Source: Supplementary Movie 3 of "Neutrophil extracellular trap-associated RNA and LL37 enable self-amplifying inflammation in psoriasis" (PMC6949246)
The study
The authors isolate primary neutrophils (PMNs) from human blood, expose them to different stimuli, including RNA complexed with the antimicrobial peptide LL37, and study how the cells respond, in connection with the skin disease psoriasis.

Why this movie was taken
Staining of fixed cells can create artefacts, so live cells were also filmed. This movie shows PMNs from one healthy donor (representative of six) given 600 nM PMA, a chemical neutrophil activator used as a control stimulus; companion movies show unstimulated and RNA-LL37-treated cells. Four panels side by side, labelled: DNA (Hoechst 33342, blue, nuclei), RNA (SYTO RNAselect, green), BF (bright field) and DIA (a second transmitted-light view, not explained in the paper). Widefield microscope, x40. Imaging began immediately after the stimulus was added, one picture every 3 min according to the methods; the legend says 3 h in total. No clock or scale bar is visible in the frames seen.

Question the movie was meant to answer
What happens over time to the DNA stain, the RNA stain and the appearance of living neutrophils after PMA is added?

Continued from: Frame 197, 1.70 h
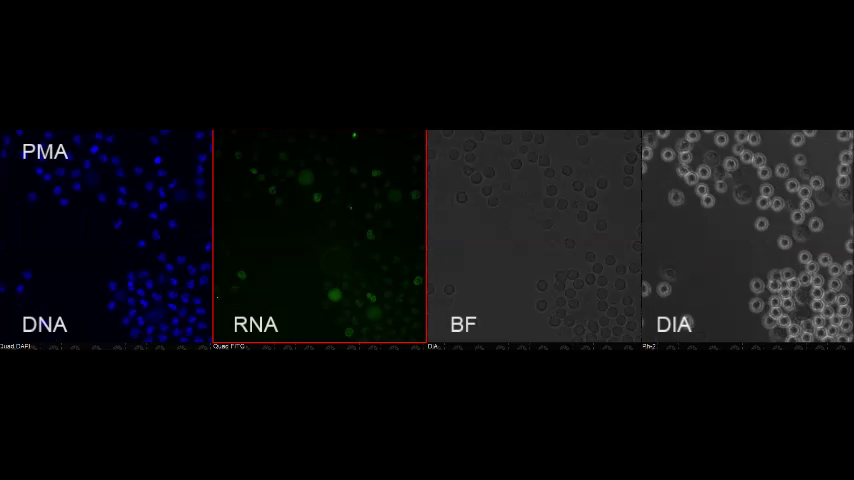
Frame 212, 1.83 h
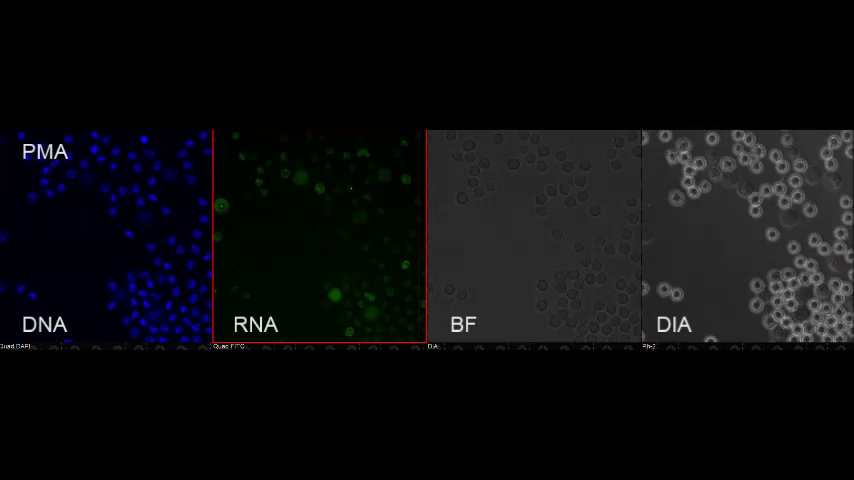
Chromatin is now opening abruptly in individual neutrophils. The ghost above the lower cluster, which had patchy SYTO staining over a compact nucleus at 1.70 h, best matches by the shared drift a faint, even Hoechst disc about one and a half times as wide, nearly filling a smooth, rimless ghost in DIA. Total Hoechst signal is not reduced, as expected if one nucleus has spread out. The SYTO signal has become dimmer and smoother at its peak but larger in total, so it has spread with the chromatin rather than been lost. This fits decondensed chromatin swelling through a failing nuclear envelope and mixing with cytoplasm. In other work, PMA-driven chromatin expands within minutes until the cell membrane stops it (PMC6138659). It is faster than the gradual widening of the ghost followed from 0.79 h.

The failing cell followed since 1.31 h is also starting to broaden its nucleus, half an hour after its rim failed. Other broad discs also match ghosts. DNA still seems confined to the cell outline, with no expelled NET. The large SYTO ring at the field's edge lacks a clear cell in DIA and is probably a defocused, floating object. Most neutrophils keep compact nuclei and refractile rims, and most of these carry faint SYTO.

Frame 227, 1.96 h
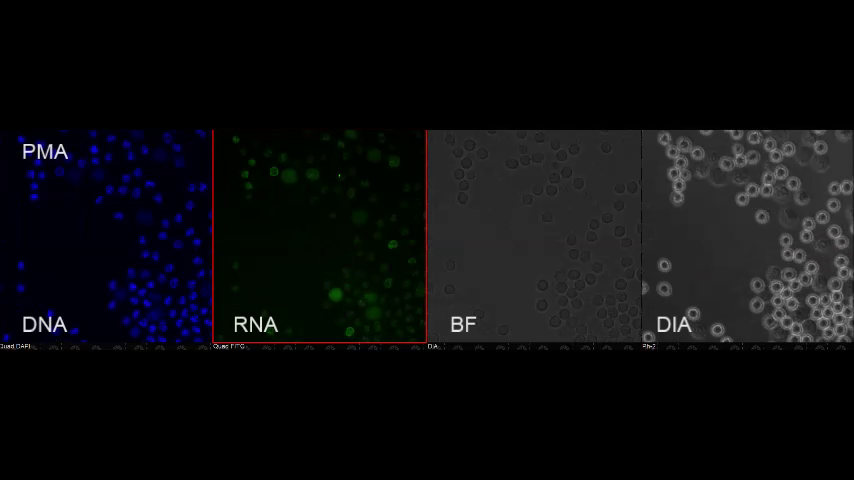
Chromatin decondensation remains confined to a minority of neutrophils, and the swollen cells are holding their DNA rather than expelling it. The wide, faint Hoechst disc above the lower cluster keeps the same width and soft round outline, so the loosened chromatin has probably reached the limit of the cell and is held by residual membrane or cortex. That disc and its SYTO signal stay in place while intact neighbours drift about two cell diameters past, so the ghost is probably stuck to the glass.

Two other broad Hoechst signals travel with the flow, so swelling does not require anchorage. One is the cell that lost its rim at 1.31 h: its nucleus is now about one and three-quarter times the normal width, and its SYTO ring has become an equally wide, smoother disc. In this cell lost refractility came first, SYTO signal next, and chromatin opening roughly half an hour or more later.

Two SYTO-positive cells can be followed along the drift, one now a clear ring, while the brightest signals in the lower cluster persist in place. The large ring at the edge has gone, consistent with a floating object leaving the field. Most neutrophils remain refractile with compact nuclei, over half of them with clear SYTO signal, and no NET is visible.

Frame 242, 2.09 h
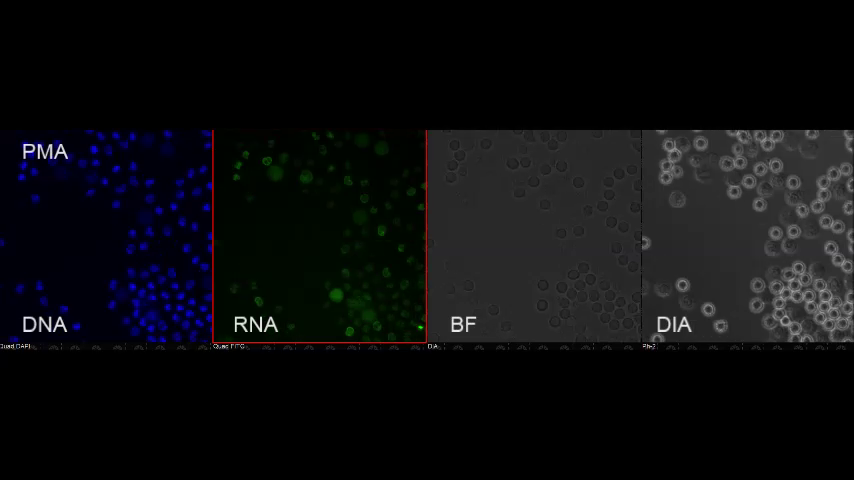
RNA staining is spreading through the PMA-treated neutrophils, including cells that still look intact, so the response is gathering pace. Patchy SYTO rings now mark many more cells, especially in the upper group, and granular, low-refractility ghosts are more numerous in DIA. One ghost at the lower side carries a clear SYTO ring. About half of refractile cells also have clear SYTO signal over compact nuclei. Arrival alone is therefore unlikely, and membrane failure cannot be the only cause; the dye may enter living cells slowly, or RNA may become more accessible. In the unstimulated movie strong SYTO signal stays rare, although its display is darker.

Chromatin change lags behind. At the spot held by the cell flattened since 0.66 h there is now a wide, granular ghost with a weak SYTO signal and a still compact nucleus; a neighbour lay over it at 1.96 h, so its identity is likely rather than certain. A few other nuclei look broader and dimmer, possibly early decondensation. The disc above the lower cluster stays in place as neighbours move past.

In the lower cluster one neutrophil has gone the other way, shrinking to a small, unusually bright sphere with a compact nucleus, as in apoptotic-type death. Most others remain refractile, and no NET is visible.

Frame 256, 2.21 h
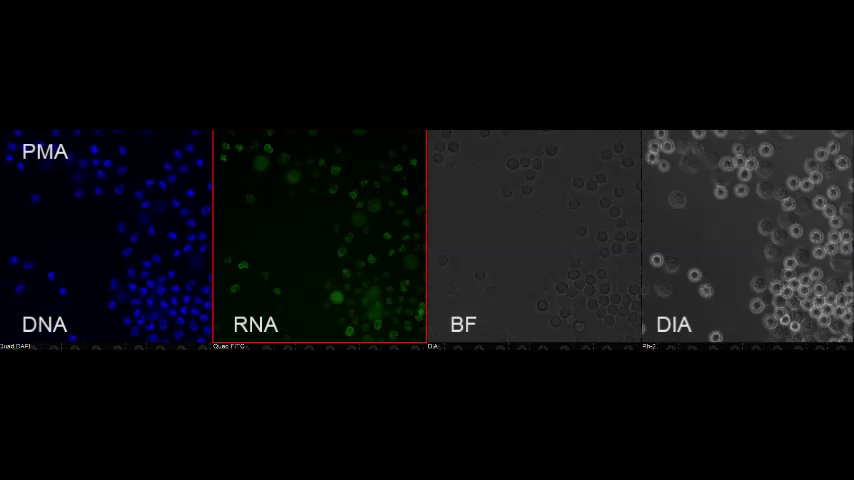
Chromatin decondensation appears to have reached another neutrophil, and the change looks fast. Followed by the shared drift of its neighbours, a nucleus to the side of the anchored Hoechst disc best matches a new disc nearly one and a half times as wide, its patchy SYTO signal now an even haze of the same width. That repeats the 1.83 h sequence: the nucleus probably yields, chromatin fills the cell, and the SYTO signal spreads with it, dimmer at its peak but not smaller in total. The match rests on drift, so it is likely rather than certain. Another faint disc nearer the field's edge may have drifted in.

The anchored disc keeps its place and roughly its width as intact cells pass, again supporting retained chromatin. An isolated ghost in the upper group also stays put but still has a compact nucleus, while its SYTO signal strengthens, so gripping the glass, losing refractility and gaining stain do not require decondensation.

The SYTO-positive population keeps growing, and about two-thirds of refractile cells now carry clear signal over compact nuclei. A second cell in the lower cluster has shrunk to a small, bright sphere beside the first, so PMA-treated neutrophils are not all dying the same way. No expelled NET is visible.

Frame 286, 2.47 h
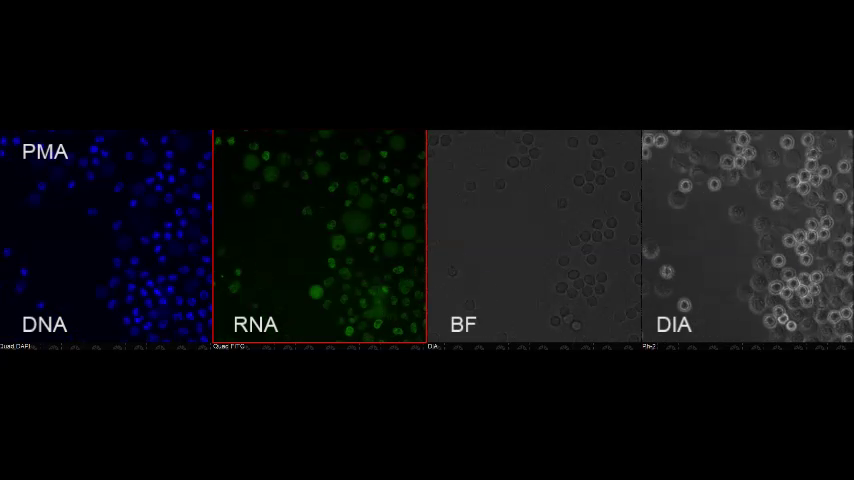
Chromatin decondensation is now spreading through many neutrophils, and one cell has probably begun true NET release. The anchored Hoechst disc above the lower cluster stays in place but by 2.34 h has widened abruptly by about half, to roughly two intact-cell diameters at its faint edge, thinning until barely visible, while its SYTO haze expands with it. The jump is largely over within about eight minutes. At first the spread-out Hoechst signal still adds up to one nucleus, so this is probably one cell's DNA escaping as its remaining membrane or cortex ruptures. A rounded cloud rather than a jet is a known, less common form of release (PMC10418979). SYTO may follow dispersing RNA or bind DNA; some defocus could contribute.

The isolated ghost in the upper group gives the sequence without relying on drift matching. Its compact nucleus broadens and dims, its patchy SYTO becomes an even haze, and its granular interior turns smooth in DIA. Lost refractility and SYTO staining therefore precede nuclear collapse in this cell.

Faint Hoechst discs have roughly tripled since 2.21 h, too many for drift alone to explain easily. Fewer neighbours remain refractile, most with SYTO signal over compact nuclei, so the response is accelerating but asynchronous.

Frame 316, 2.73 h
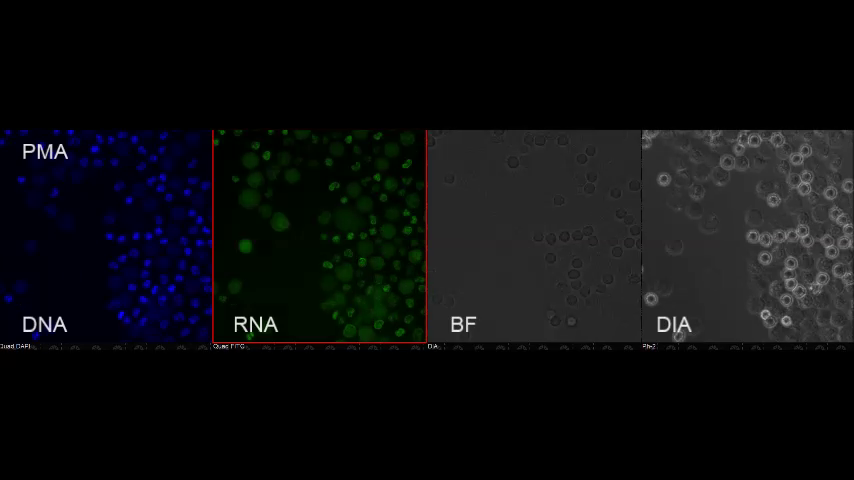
Chromatin decondensation keeps spreading cell by cell; wide Hoechst discs have nearly doubled again since 2.47 h. In a ghost beside the large disc, at the margin of the crowded area, the Hoechst-marked nucleus stays compact until about 2.60 h, then becomes a wide, dim disc, while its patchy SYTO turns to an even haze. The already broad nucleus of the isolated ghost near the upper group widens abruptly by 2.60 h without moving, and its total SYTO signal roughly triples. A granular ghost drifting between them probably decondenses too. Yet another low-refractility cell with patchy SYTO keeps its compact nucleus throughout, so timing probably depends on each cell's own progress in protease activity and envelope weakening.

Total SYTO signal thus rises, not falls, as chromatin opens, and its width matches the Hoechst disc. Either more RNA becomes accessible or the dye binds the opened DNA.

The most expanded cloud shifts only about half a cell diameter despite the drift, rounded and fainter, so its chromatin remains cohesive and still loosely held. No strands stream away. Other discs drift freely; the brightest SYTO disc, a ghost since the start, has left the lower cluster and crossed the open area intact. Refractile neighbours with compact nuclei are now a minority.

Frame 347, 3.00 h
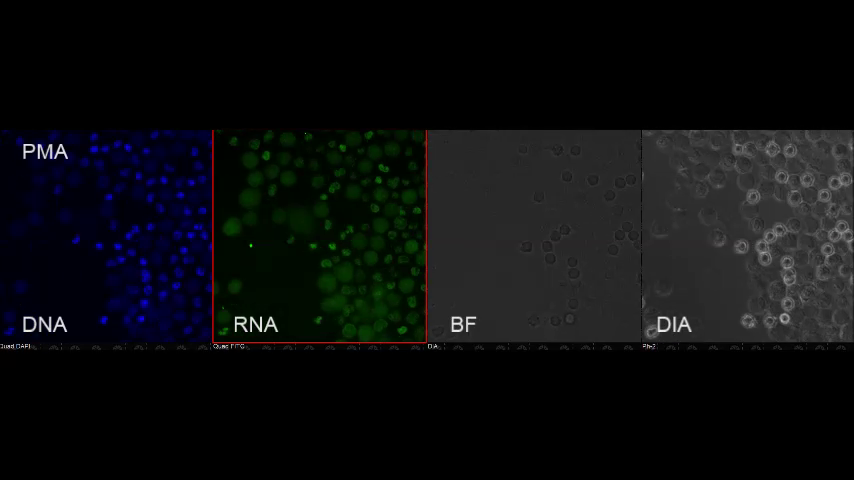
Chromatin decondensation continues cell by cell, and by the end many neutrophils have become wide ghosts holding faint, even Hoechst and SYTO discs of equal width. Only about a third as many cells keep refractile rims as at 1.3 h. The largest cloud now drifts about three cell diameters along with its neighbouring disc, so its earlier anchorage was only temporary. It travels as one cohesive mass, slightly drawn out and without visible strands, which suggests that its released chromatin remains entangled.

At the edge of the cell-free area, one neutrophil stays refractile until about 2.91 h although it already carries SYTO signal over its nucleus. By 3.00 h its rim is dim and ragged, its SYTO is no stronger, and its Hoechst-marked nucleus is still compact and lobed. Here staining preceded the loss of refractility, and chromatin had not yet opened. Another nucleus in the upper group probably broadens and fades gradually, so the transition is not abrupt in every cell. One of the shrunken, bright cells in the lower cluster persists with a compact nucleus.

An intense SYTO speck outruns nearby cells and is probably free debris. Three hours after PMA, the response is widespread but still asynchronous: SYTO staining and lost refractility generally precede chromatin opening, in either order, and clear expulsion remains rare.

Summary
PMA bypasses surface receptors to activate protein kinase C. In other work, the resulting oxidants and granule proteases loosen neutrophil chromatin until the nucleus and membranes fail. Here the neutrophils began mostly round and refractile, with compact Hoechst-marked nuclei. From about 0.14 to 0.53 h some pushed out ruffles and pulled them back, but unstimulated cells did much the same. Loose cells drifted and crowded together while a few stayed anchored. From about 1.05 h faint SYTO signal rose over the nuclei of most cells, including refractile ones, and individual cells became ghosts with brighter, patchy or ring-like SYTO. A few ghosts already carried broad Hoechst discs on arrival; one widened its nucleus between 0.79 and 1.44 h, and another, refractile at 1.18 h, did so around 1.83-1.96 h. Wide discs rose from about 4 at 2.21 h to more than 20 at 3.00 h. One disc expanded abruptly by 2.34 h, probably as its last membrane or cortex ruptured. By the end refractile cells had fallen to about a third of their peak. A few cells instead shrank to small bright spheres. Clear DNA expulsion was rare.

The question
After PMA, living neutrophils gain SYTO signal over the nucleus, lose their refractile rim and then, cell by cell, convert compact nuclei into broad, dim DNA discs. SYTO changes from rings or patches to haze as chromatin opens. The baseline is 0.00 h, early staining shows at 1.05-1.96 h, and the widespread change at 2.47-3.00 h. The unstimulated companion movie shows drift, ruffling, Hoechst brightening and some contrast loss too, but no wide discs and little strong SYTO, so those last two can be tied to PMA with fair confidence, from one donor each. The movie answers only partly for mechanism and NET release. Drift makes many identities uncertain, out-of-focus cells can mimic swollen ones, and SYTO may bind opened DNA.

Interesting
First, SYTO signal has nearly the same width as the Hoechst signal, in compact nuclei and in discs alike, and its total rises as chromatin opens. It may report nuclear or perinuclear RNA becoming accessible, slow dye entry, or weak DNA binding, which is not fully excluded for this dye (PMC11239898). I am sure of the overlap, not its cause. RNase or DNase after permeabilisation, an impermeant DNA dye and a lamin B reporter could separate these.

Second, neighbours sharing the same PMA differ by an hour or more, and one cell took about half an hour or more from losing its rim to opening its chromatin. Cell age, granule protease content or oxidant output may set the delay. I am sure of the asynchrony, not its source. Single-cell oxidant imaging, sorting by CXCR4/CD62L and elastase inhibition would test this.

Third, swollen cells mostly keep DNA and SYTO together in rounded masses, and even the largest cloud drifts without visible strands. In other work, expanding chromatin is held at the cell membrane until it ruptures (PMC6138659). Here rupture may be late, or weak adhesion may limit expulsion. I am moderately sure of the retention, but thin strands could be missed. Membrane dyes, impermeant DNA dye, z-stacks and adhesive coatings with β2-integrin blockade could test it.

